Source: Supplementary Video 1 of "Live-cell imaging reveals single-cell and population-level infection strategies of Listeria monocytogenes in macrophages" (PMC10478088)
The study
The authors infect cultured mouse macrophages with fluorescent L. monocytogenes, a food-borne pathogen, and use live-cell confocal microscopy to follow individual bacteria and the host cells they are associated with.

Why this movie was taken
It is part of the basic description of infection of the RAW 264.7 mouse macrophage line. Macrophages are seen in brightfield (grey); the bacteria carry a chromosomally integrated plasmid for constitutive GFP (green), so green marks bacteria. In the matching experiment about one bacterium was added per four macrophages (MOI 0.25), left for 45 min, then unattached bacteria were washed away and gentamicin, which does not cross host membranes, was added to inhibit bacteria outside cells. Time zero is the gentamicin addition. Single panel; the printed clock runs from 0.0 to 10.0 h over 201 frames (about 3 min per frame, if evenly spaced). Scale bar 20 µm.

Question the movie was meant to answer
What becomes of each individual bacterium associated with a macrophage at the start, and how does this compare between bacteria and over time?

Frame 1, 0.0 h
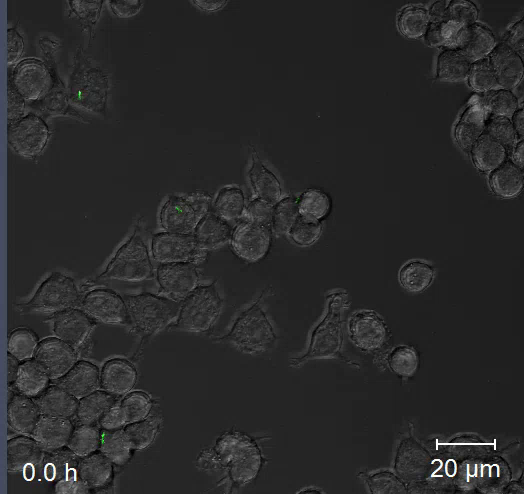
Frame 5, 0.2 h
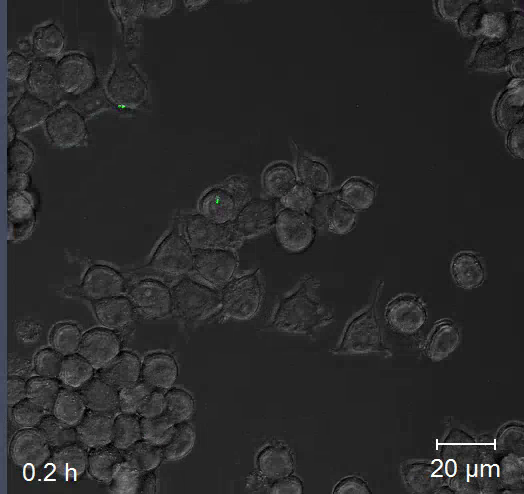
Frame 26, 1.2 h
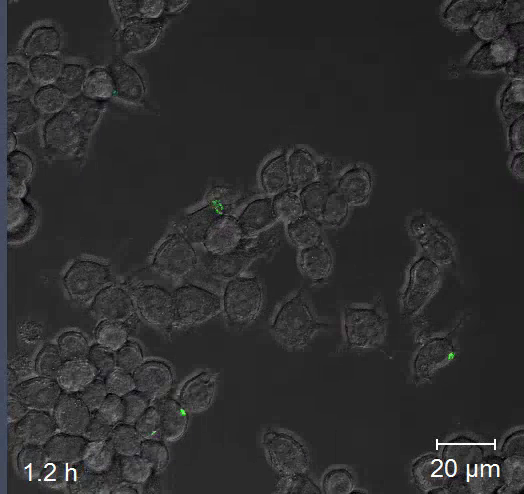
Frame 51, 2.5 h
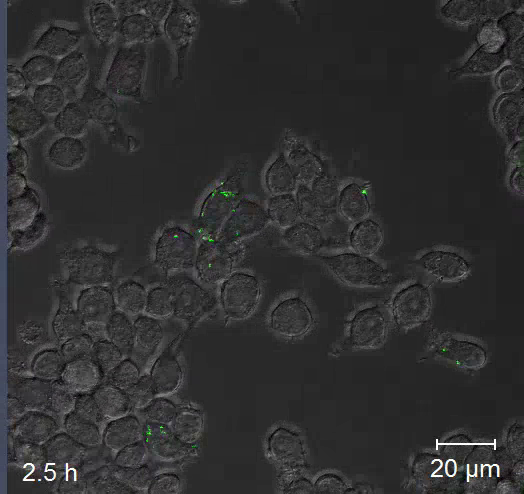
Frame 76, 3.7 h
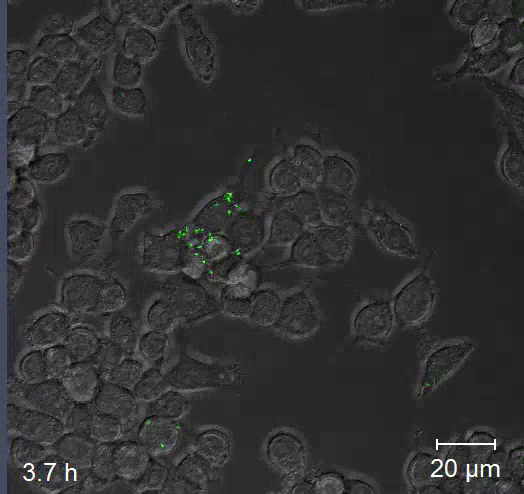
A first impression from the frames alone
One of four time-zero sites yields the dominant infection, and its advantage is set within the first hour. Seen: four GFP-positive sites are obvious at 0.0 h. The central-cluster site becomes a small group by 1.2 h and the dominant infection by 10 h. The upper-left site dims from about 0.7 h, the far-end site never clearly grows, and the lower-left time-zero site is lost by 0.1 h. Established: vacuole escape is needed for fast cytosolic growth, and phagosomes can kill Listeria. Inference: an early bottleneck, probably escape versus confinement, decides most of the outcome, so the population's growth comes from a small minority of founders. Four sites are too few to give a proportion.

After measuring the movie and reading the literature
One Listeria site dominated; a second grew too
In this movie one of four starting bacterial sites produced most of the bacteria at ten hours, but a second site that seemed lost grew as well, and whether the winner's lead was set in the first hour cannot be told from this single image plane.

What cannot be tested comes first: the movie is one plane with no vacuole marker, so neither escape from the vacuole nor hidden growth out of focus can be checked. The claim about an early bottleneck therefore cannot be settled here.

What is seen: of four time-zero sites, two are followed by growing infections, one leaves the plane and one stays without visible growth. The central site starts as one rod, looks divided by about 0.75 h and is a small group by 1.2 h. Its region holds 81-86% of green area at 9-10 h, at four thresholds. The upper-left bacterium fades over 0.5-0.9 h while the central one grows, so field-wide bleaching is unlikely. The far-end spot flickers for about three hours.

The lower-left site was misread as lost. A rod reappears at 0.85 h, about 6 um from the expected place after correcting a stage jump, beside what looks like the same cell, and the site becomes a focus about a fifth the size of the winner. Identity is probable, not proven, and a bright newcomer at 1.1 h may have joined it.

Timing evidence points both ways. For an early-set lead: the central/lower-left ratio at 0.8-1.6 h (2.6-5.9) is already close to that at 9-10 h (4.8-6.4), and the first-hour leader ends largest in Video 2 and, from a near-tie, in Video 3. Against: the ratio falls to 1.4-1.5 at about 2 h and then rises again, with a widening gap at 2.4-5 h at three of four thresholds; and in Videos 2 and 3 some sites with no signal at 1 h catch up with others. The fall may reflect the newcomer, and the rise may reflect focus loss, because the lower-left area dips at 2.6-3.2 h. Videos 2 and 3 show reporters, not bacterial counts. I withdraw my earlier wording that much of the lead builds after two hours.

The core finding is the paper's own first result, with this movie cited: 32% replicate, 32% stay, 36% disappear, and replication usually begins within 2 h. The paper also shows that some cytosolic bacteria do not replicate, so escape is not the only control. Growth and slowing of foci are measured elsewhere in epithelial cells. Nothing established here is new; what sets final focus size remains an open question.

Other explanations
1. Early escape-versus-confinement bottleneck (first reader). For: central divides early; its ratio at 0.8-1.6 h already resembles the 10 h ratio; the first-hour leader stays largest in Video 2 and, within a near-tie, Video 3; the paper links 81% of replicating bacteria to actin and 49% of non-replicating ones to LAMP1. Against: near-parity with lower-left at about 2 h, about 11% of all bacteria cytosolic but not replicating. No vacuole marker here. Contributor to grow/no-grow about 60%; main cause of central v lower-left about 25%.
2. Focus and cell thickness. For: lower-left vanishes about 0.7 h then returns, and dips at 2.6-3.2 h. Partial cause of the 2-5 h gap about 60%; only cause about 30%.
3. Several bacteria feeding one focus. Central: one rod at t0, against. Lower-left: newcomer may have joined, about 50%. Its apparent 2.65 doublings/h at 0.9-2.4 h, against central 0.90, cannot be division alone on that yardstick.
4. Field-wide bleaching or display scaling: central grows while upper-left fades; ranking holds at four thresholds. About 5%.
5. Upper-left killed v out of plane v left its cell: inseparable; the paper has the same caveat.

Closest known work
PMC10478088 (opened; source, nearest): same founder fates, same early onset of replication; it does not compare how large each focus becomes. PMC11838505 (opened; bioRxiv 2025): 122 epithelial foci, doubling about 80 min, later slowing, benefit from spread; here central area growth also slows (about 0.9 to 0.4 doublings/h), possibly from crowding. PMC7580998 (opened): half of bacteria escape within 13 min, 12% stay over 1 h in epithelial vacuoles, with growth possible inside; not macrophage final yield. Abstract only: PMC6363384 (rare pioneers dominate spread within foci), PMC5708623 (late vacuolar persistence), PMC11046682 (one clone usually dominant in mouse brain). Left as new: nothing established; only the open question of what sets final focus size.

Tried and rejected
Stage drift: one jump at frame 5, allowed for. Duplicate frames: none found. Threshold dependence: four levels, same final ranking. Withdrawn from my first draft: that the lead builds mainly after 2 h; the 0.8-1.6 h ratios and the newcomer do not allow it. Fixed head start: smoothed lag is about 0.4 h at 60 px and 4.5 h at 400 px (threshold 20), but the first value may include the newcomer, so not decisive. Late bacterial counting not attempted because central bacteria merge. Fixed boxes: late spread across y=385 could move area between sites.

